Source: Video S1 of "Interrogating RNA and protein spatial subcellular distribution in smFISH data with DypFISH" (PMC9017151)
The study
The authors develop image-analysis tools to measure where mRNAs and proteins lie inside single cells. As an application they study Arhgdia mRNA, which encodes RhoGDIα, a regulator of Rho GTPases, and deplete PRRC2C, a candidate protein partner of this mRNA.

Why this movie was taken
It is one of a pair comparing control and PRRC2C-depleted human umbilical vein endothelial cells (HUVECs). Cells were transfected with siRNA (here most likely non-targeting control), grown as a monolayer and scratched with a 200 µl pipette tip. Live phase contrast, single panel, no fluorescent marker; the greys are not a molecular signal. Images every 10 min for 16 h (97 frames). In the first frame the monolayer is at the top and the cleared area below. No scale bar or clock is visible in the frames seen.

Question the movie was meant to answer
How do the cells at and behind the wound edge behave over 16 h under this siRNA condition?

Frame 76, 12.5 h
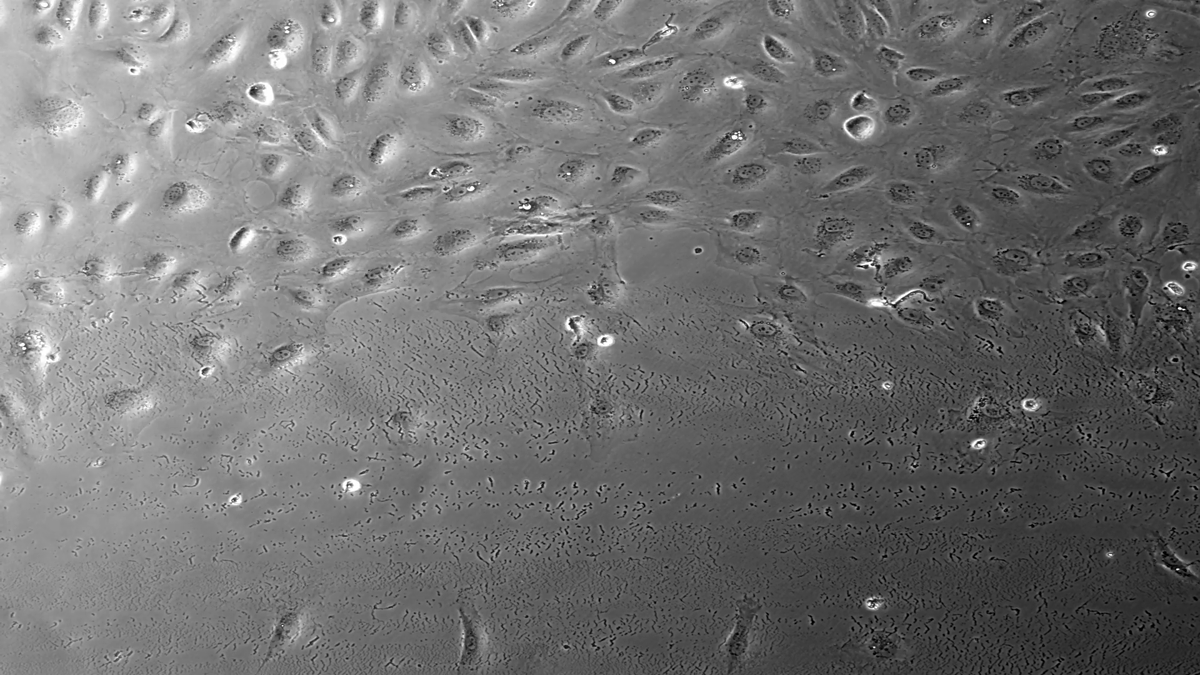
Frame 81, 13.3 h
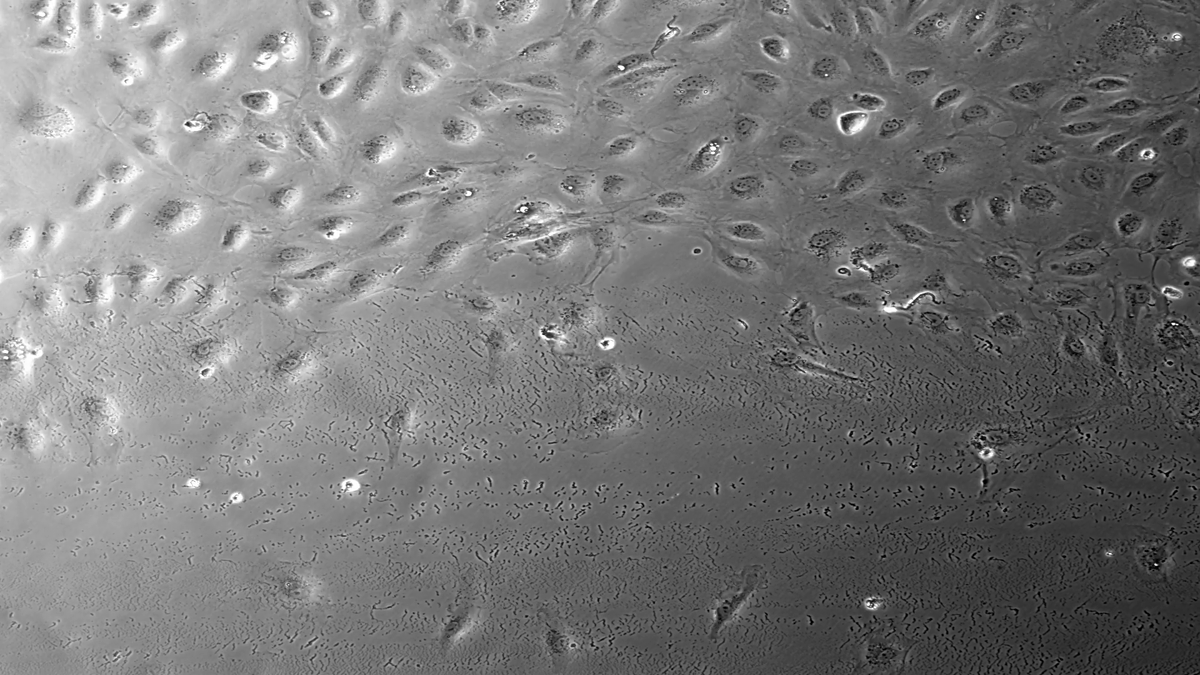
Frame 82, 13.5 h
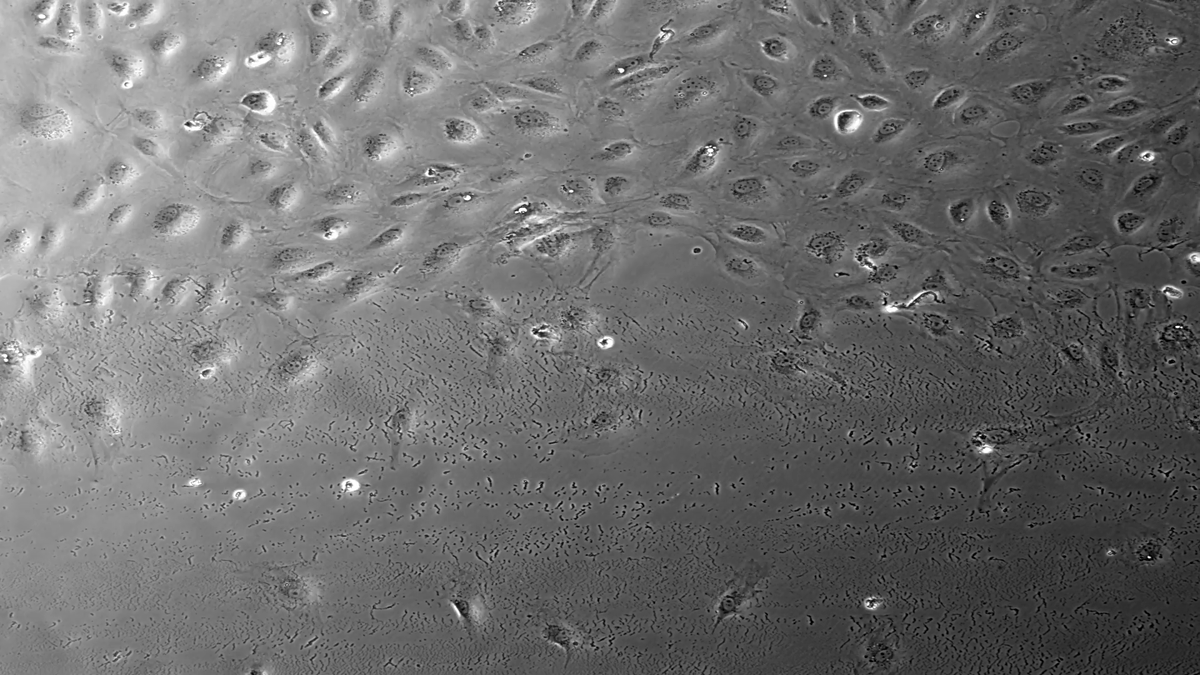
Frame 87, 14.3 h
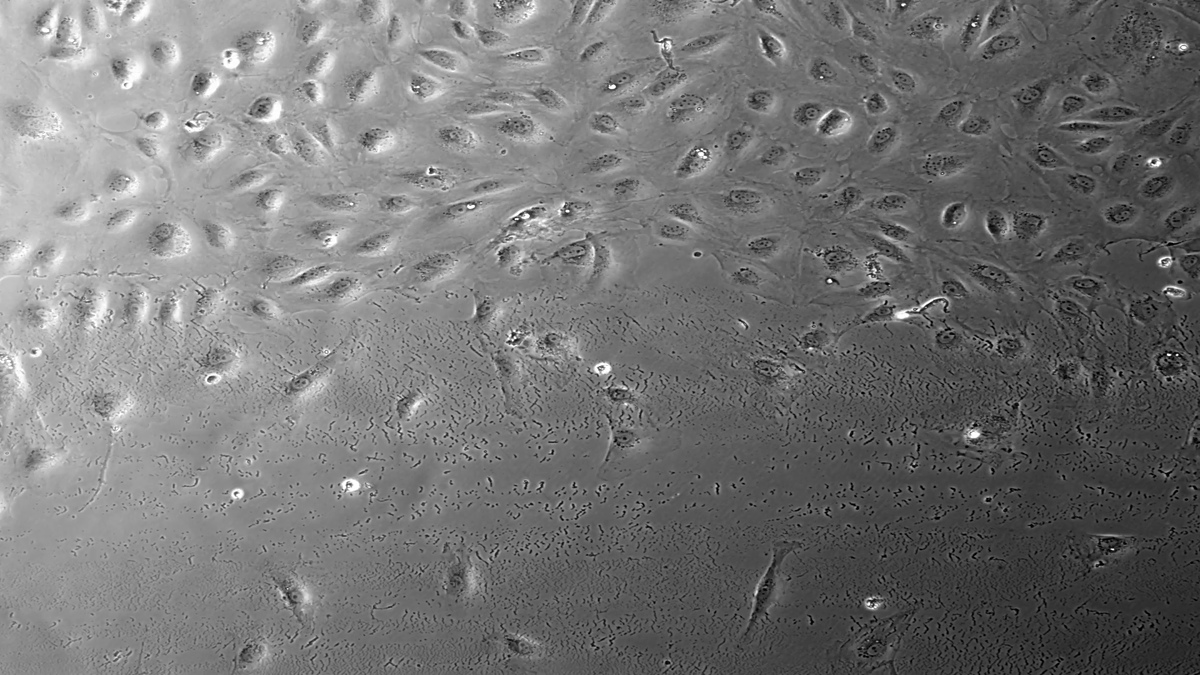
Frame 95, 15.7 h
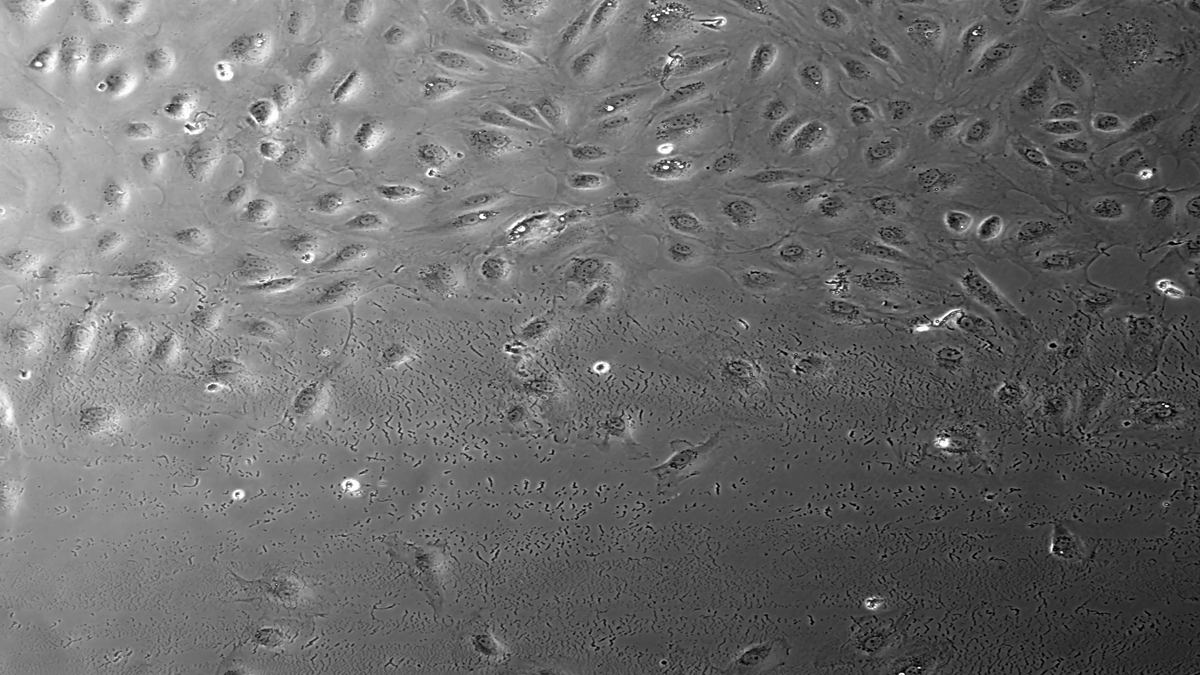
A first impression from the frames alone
Four or five neighbouring nuclei form an evenly spaced palisade perpendicular to the score line. Seen: between about 12.3 and 14.5 h adjacent nuclei take similar elongated shapes, similar spacing and a common direction into the gap as they cross the residue line, then lose some of this regularity by 15.7 h. The notes record the shared advance but not the comb-like regularity or its location on the line. Inference: the line may synchronise cells by holding them until they cross together, or lateral junctions may space them. Regular spacing suggests either a mechanical fingering or alignment process rather than independent leaders.

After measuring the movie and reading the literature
Cells briefly line up while entering a scratch
Four neighbouring blood-vessel cells briefly line up side by side and move together into a scratch, but they crossed its edge at different times and similar rows appear away from any line in a companion movie, so the line need not be the cause.

What could not be tested comes first: no junction, force or nuclear marker exists and both wounds are scratches, so neither the cause of the row nor any causal effect of the line can be established. Everything below concerns one row of four cells, plus a weaker fifth.

The row is real. Four neighbouring bodies at the left of the old margin stand abreast and point into the gap, and can be followed from frame to frame in a recording that neither drifts nor repeats. Their orientational order rises from 0.87 to 0.96 between frames 73 and 85, while their spread along the migration direction shrinks from 8.6 to 2.3 px and later widens to 10. Tracked by the same method as all other cells, they share direction unusually well: mean neighbour cosine 0.99, reached by 0 of 145 other four-cell chains in this movie and 6 of 343 in the companion.

The interpretation fails where it can be checked. The five cells passed the residue line at about 11.1, 11.8, 12.0, 12.7 and 13.3 h, so they were not held and released together, although two lingered near it. Spacing alone is ordinary at the visual peak (CV 0.11, near the lower quartile) and most even later (0.04 at frames 91-93); what fades is standing abreast, not regularity. Side lighting pushes the whole left strip toward vertical, which exaggerates the comb.

Results against my own reading: in the same side-lit strip, none of 126 other chains in this movie combines the row's order, perpendicularity and even spacing; 13 of 265 do in the companion movie, away from a score line, though several are poor by eye. So the combination is rare here rather than commonplace. I also cannot show that leaders guided it: the three trackable leaders ahead moved in partly different directions (cosines 0.60-0.86) and two were slower than the row.

I keep a modest conclusion: a transient patch of co-aligned, co-moving neighbours, an ordinary kind of collective endothelial behaviour, about 70% likely. The nearest paper opened, PMC4776176, reports aligned HUVEC followers with coherent velocity at wounds. What is left as new is a brief even spacing in one row. The source paper plots wound-directed Golgi polarity, area, velocity and directness; Figure 4 has no wound data.

By-product, inferred from one pair: the companion closes further and the paper's control migrates more (S4D), so this movie may be the PRRC2C-depleted one.

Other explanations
1. The line holds cells and releases them together (about 8%). FOR: the only such row in this movie lies just past the line; A stayed at y 270-273 in frames 61-67 and D slowed at 265-268. AGAINST: 5 of 5 crossings staggered over 2.2 h; B and C did not park; rows occur off the line in the other movie. A weaker local effect of the line is not excluded: it needs wounds made without a score.
2. Lateral junctions or force set an even spacing (about 12%). FOR: CV falls from about 0.3 to 0.04; neighbour cosine 0.99; the combination is rare in this movie (0 of 126). AGAINST: one row, chosen after looking; low CV lasts 2-3 sampled frames. Needs VE-cadherin imaging or junction disruption; cannot be run here.
3. Side-lighting artefact alone (about 5%). FOR: the whole strip is biased to vertical. AGAINST: 0 of 126 strip neighbours under the same light show the pattern; C and D turned from about 50 to 80 degrees in place.
Remaining about 5%: other.

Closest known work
Nearest: PMC4776176 (opened, passages): HUVEC clusters, followers aligned <10 degrees next to leaders, random by about 250 um, coherent velocity. Same: aligned, co-moving endothelial neighbours at a wound. Differs: actin-fibre angles, barrier-made wounds, alignment to leaders (which I could not show here), no spacing in the passages read. Left as new: only a four-cell row with transiently even spacing, n=1.
PMC6110746 (opened, passages): epithelial leader spacing set by force correlation length; MDCK/HaCaT, leader-to-leader, not adjacent followers.
PMC7723264 (opened, passages): keratinocytes migrating independently in scratched mouse skin; a contrast.
PMC8170781 (opened, passages): endothelial wound analysis; no row spacing in the passages read.
PMC11459176, PMC10505199 (search openings only): local orientational order in cell monolayers.

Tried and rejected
Ellipse fits were rejected for orientation (relief widens bodies). First segmentation over-split. The mixed-method velocity comparison of a check is replaced by a check. The claim that chains 'as neat' occur in every frame is withdrawn: under the stricter, shading-matched cut-offs this movie has none. Leader guidance was tested on 3 leaders and not supported. The chain null overlaps in cells and time, so counts are not independent, and some chains are poor by eye. The row was picked after looking, so no p value is given. No micron scale.

